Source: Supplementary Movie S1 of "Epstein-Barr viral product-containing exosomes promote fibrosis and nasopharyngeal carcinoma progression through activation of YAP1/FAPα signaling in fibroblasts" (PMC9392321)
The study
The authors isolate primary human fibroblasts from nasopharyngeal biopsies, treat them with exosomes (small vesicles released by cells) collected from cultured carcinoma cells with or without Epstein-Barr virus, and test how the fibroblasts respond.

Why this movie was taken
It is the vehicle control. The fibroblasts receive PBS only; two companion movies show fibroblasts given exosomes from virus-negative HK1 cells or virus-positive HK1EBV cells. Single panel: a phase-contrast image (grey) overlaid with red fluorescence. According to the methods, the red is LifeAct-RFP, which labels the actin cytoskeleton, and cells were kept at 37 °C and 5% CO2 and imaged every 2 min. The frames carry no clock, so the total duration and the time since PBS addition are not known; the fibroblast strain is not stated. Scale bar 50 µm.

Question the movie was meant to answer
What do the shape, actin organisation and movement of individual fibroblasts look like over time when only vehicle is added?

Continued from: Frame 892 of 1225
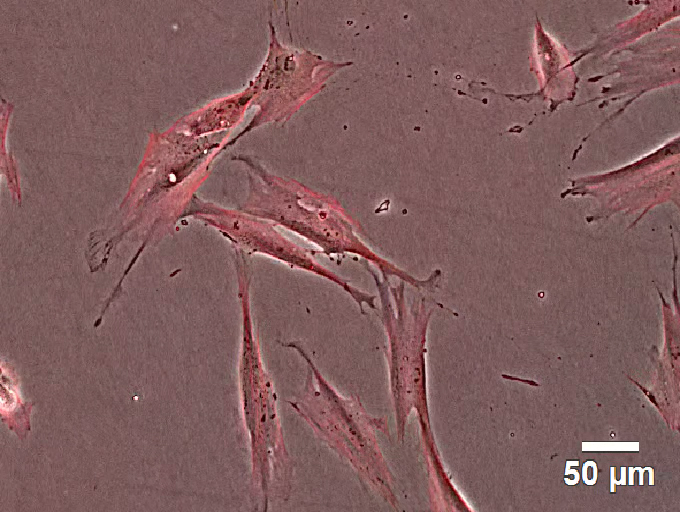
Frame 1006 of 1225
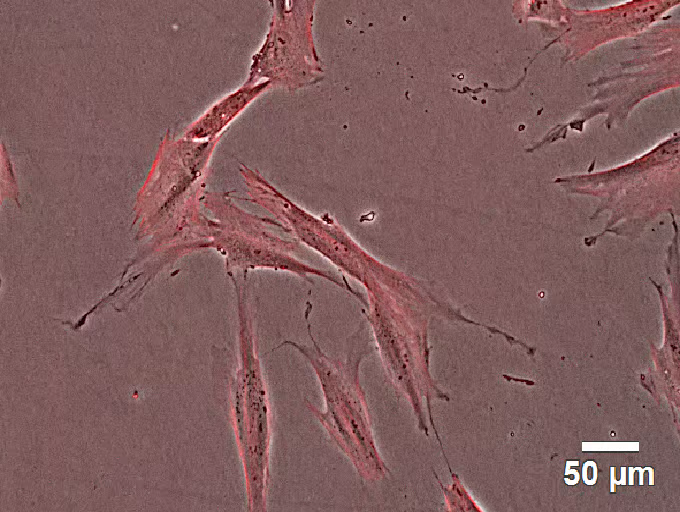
The rod-shaped cell consolidates its contact with the pair, while thinner links around it fail. Its prongs fill into a broad, ribbed lamella by about frame 949. The lamella then persists along the pair and its partner, probably because wider adhesion spreads the load, though junctions and simple overlap are indistinguishable here.

The newcomer's thin process peels off the pair's flank, meets the partner's tip around frames 911–949, shortens to a spike by 968 and is resorbed. The left cluster cell then loses its flank strip, leaving the formerly round cell stretched end to end between it and the newcomer.

The partner's rear was not committed to contraction, as I implied: after frame 987 it extends about 70 µm (roughly 2 µm/min at 2 min per frame) as a thin, LifeAct-poor process. The fibroblast below and its lower neighbour draw their overlap down to a fine thread; between about frames 967 and 979 that neighbour recoils about 20 µm and rounds up with brighter LifeAct at the field edge, as a contractile cell losing most of its hold might. The cell carrying the phase-bright object leaves the field by about frame 920.

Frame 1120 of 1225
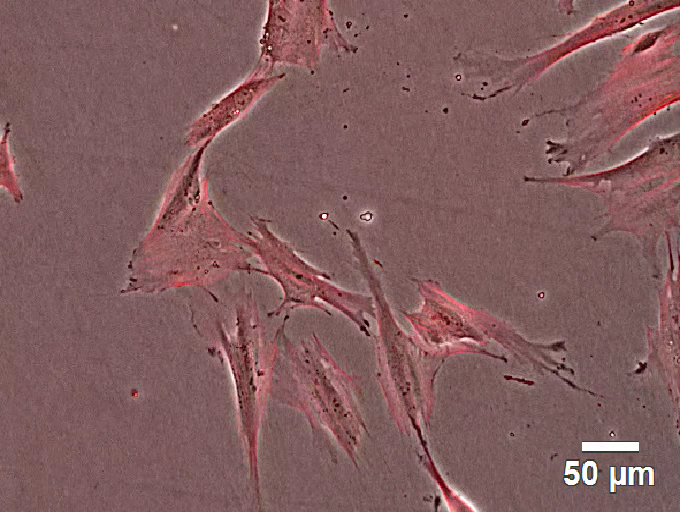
The partner spindle turns its polarity into travel: its former leading end collapses while the recently extended opposite process advances. After drawing in only slowly, the old front snaps back about 50 µm between frames 1024 and 1027 (at least 8 µm/min at 2 min per frame) and about 95 µm by 1033, leaving a thin strand. The body compacts and its LifeAct signal sharpens along the edges, then it moves toward the new front by frame 1120. Adhesion failure releasing a stretched, contractile cell probably explains such speed, which exceeds any protrusion here, though compaction also raises signal.

The fibroblast beneath it fills a process along the vacated strand and refills its thread to its lower neighbour into a thick stalk. Another fibroblast, above the right-hand cells, likewise regrows a LifeAct-poor fan over its severed beads by frame 1120. Both fit reuse of adhesive tracks.

The rod-shaped cell shifts away from the pair and its broad contact narrows, so I overstated that contact's durability. The left cluster cell withdraws its long lower prong, mostly after frame 1082, into a broad lamella, while its junction-like link to the formerly round cell thins to a neck.

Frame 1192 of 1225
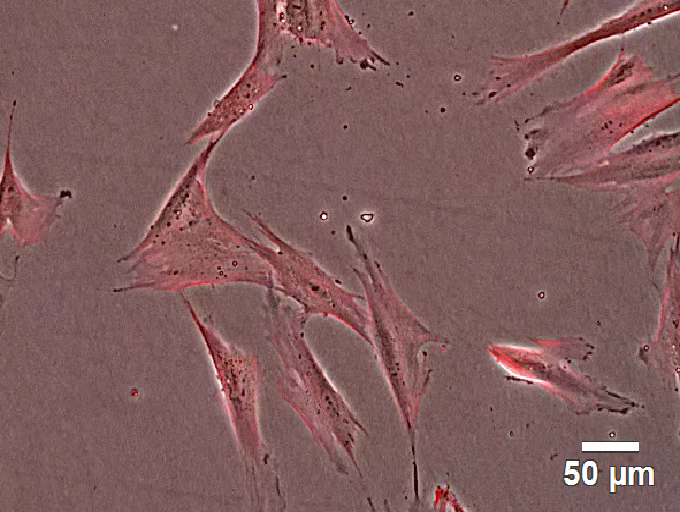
The partner spindle now turns its new polarity into a sudden body translocation. Its body stays nearly in place until about frame 1168 while the front explores; then the upper rear corner lets go and the body moves roughly 65 µm by frame 1192 (about 1.4 µm/min at 2 min per frame). At frame 1180 a point of contact still joins it to the fibroblast beneath, and this has parted by 1192, leaving that neighbour with a drawn-out corner. LifeAct brightens at the narrowed rear, consistent with myosin-driven contraction after adhesion loss, though compaction also raises signal.

The refilled stalk to the lower neighbour did not last: it thins to a taut strand at frame 1132 and breaks by 1144, as that neighbour recoils and rounds at the field edge. The fibroblast beneath then extends a thin process about 55 µm between 1168 and 1180, on a steeper course than the lost stalk, so track reuse is not needed here.

The fibroblast below the rod-shaped cell grows a LifeAct-poor process up to meet it, while the neck to the formerly round cell persists.

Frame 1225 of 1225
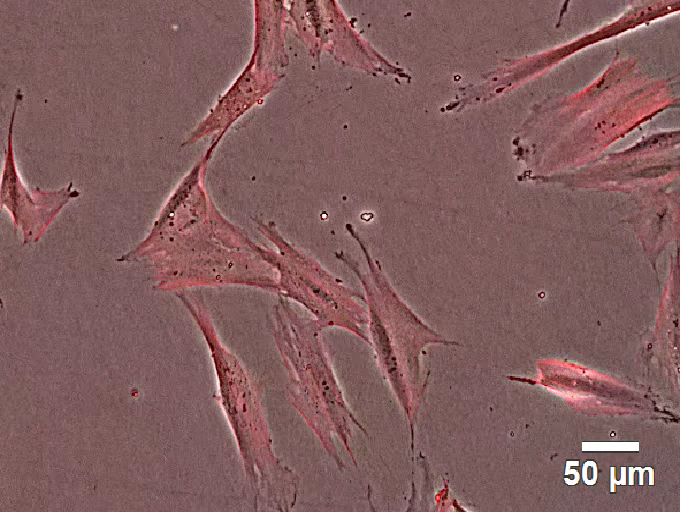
The partner spindle is finishing its translocation and rebuilding its outline around the new polarity. Its rear advances about 40 µm, fastest at the start (roughly 1.5 µm/min until about frame 1201 at 2 min per frame), then slows as the front reaches the field edge. Its upper side prong shortens to a LifeAct-rich spike and is resorbed by frame 1219, while the lower prong's tip stays nearly fixed and becomes a tail as the body slides past. That suggests a residual adhesion resisting the pull. The LifeAct peak at the rear softens as recoil slows, which fits contraction but also relief of compaction.

The left cluster cell keeps a lower corner until about frame 1214, then loses it within ten frames, while its neck to the formerly round cell survives. The process of the fibroblast beneath thins to a beaded thread, as its upper end forks.

Vehicle-treated fibroblasts thus remain episodic movers to the end: protrusion is nearly continuous, and several of the larger displacements begin as an attachment is lost, though adhesions themselves are not labelled.

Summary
Fibroblasts move by coupling actin-driven protrusion and adhesion at their tips to contraction along flanks and rears; LifeAct shows filamentous actin, but not myosin or adhesions. Times assume one movie frame per 2-min acquisition, about 41 h in all. By frame 52 (1.7 h), many broad or compact cells had elongated. Tips then explored, often at 0.4–2.5 µm/min, while bodies mostly crept. The central fibroblast stretched extensively, moved its body about 40 µm between frames 202 and 250 (7–8 h) and later withdrew its tail. By frames 433–553 (14–18 h), cells formed a loose network of contacts that often overlapped, stretched and parted. The round cell flattened early, turned alongside a neighbour at about frames 560–598 (19–20 h) and was drawn to a point by 658 (22 h). Some retractions were sudden: edges snapped back 35–50 µm within three frames, at 6 µm/min or more (frames 715–718, 808–811, 1024–1027). After its old front collapsed, the partner spindle's body moved about 65 µm from frame 1168 (39 h). Fast recoil suggests stored tension released when an attachment fails.

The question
With vehicle alone, fibroblasts switch between stars, spindles and triangles, carry LifeAct along concave edges and in parallel bundles, and extend LifeAct-poor fans and threads. They move episodically, with frequent changes of direction. The movie shows shape and behaviour clearly (frames 1, 250, 553, 820, 1225; translocation, 1168–1225), but answers actin organisation and movement only partly. LifeAct brightness also depends on expression and thickness, and its brightest values fall by about half over the movie, partly because the brightest cell moves and perhaps by bleaching. In human mesenchymal stem cells, high LifeAct expression altered stress fibres and slowed migration (PMC6397297). Cells leave the field, and my distances are estimates from a few cells. Without a pre-treatment period or known PBS timing, early spreading could be recovery from plating. Any exosome effect needs replicate tracking across all three conditions.

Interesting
First, withdrawn processes leave beads and pieces, one of which crawled, then stopped and rounded (central fibroblast, frames 202–280). They could be anucleate fragments, tension-driven beads or migrasome-like vesicles; a sudden rise in tension makes membrane tubes swell into beads (PMC9950420). Confidence is high for remnants and low for identity, since one piece rejoined its process. A membrane dye, a nuclear stain and tetraspanin-4 imaging would test this.

Second, new processes often follow old threads (frames 618–658, 705, 880–892, 1120), which may mark adhesive tracks. Confidence is moderate to low, because the 1168–1180 process took a new course. One could compare regrowth directions with chance, image fibronectin and integrins, or laser-ablate threads.

Third, the round cell's outline grew by almost half in the first 5 h and became oval, yet it sent out no process for about 19 h. It then turned, elongated beside a neighbour and remained joined to it at frame 1225. Slow recovery or cues from contact could explain this. Confidence is high for the change and low for its cause, since contact preceded the turn by about 3 h. Isolated versus paired cells on micropatterns, with N-cadherin blocking and RhoA/Rac sensors, would separate these.

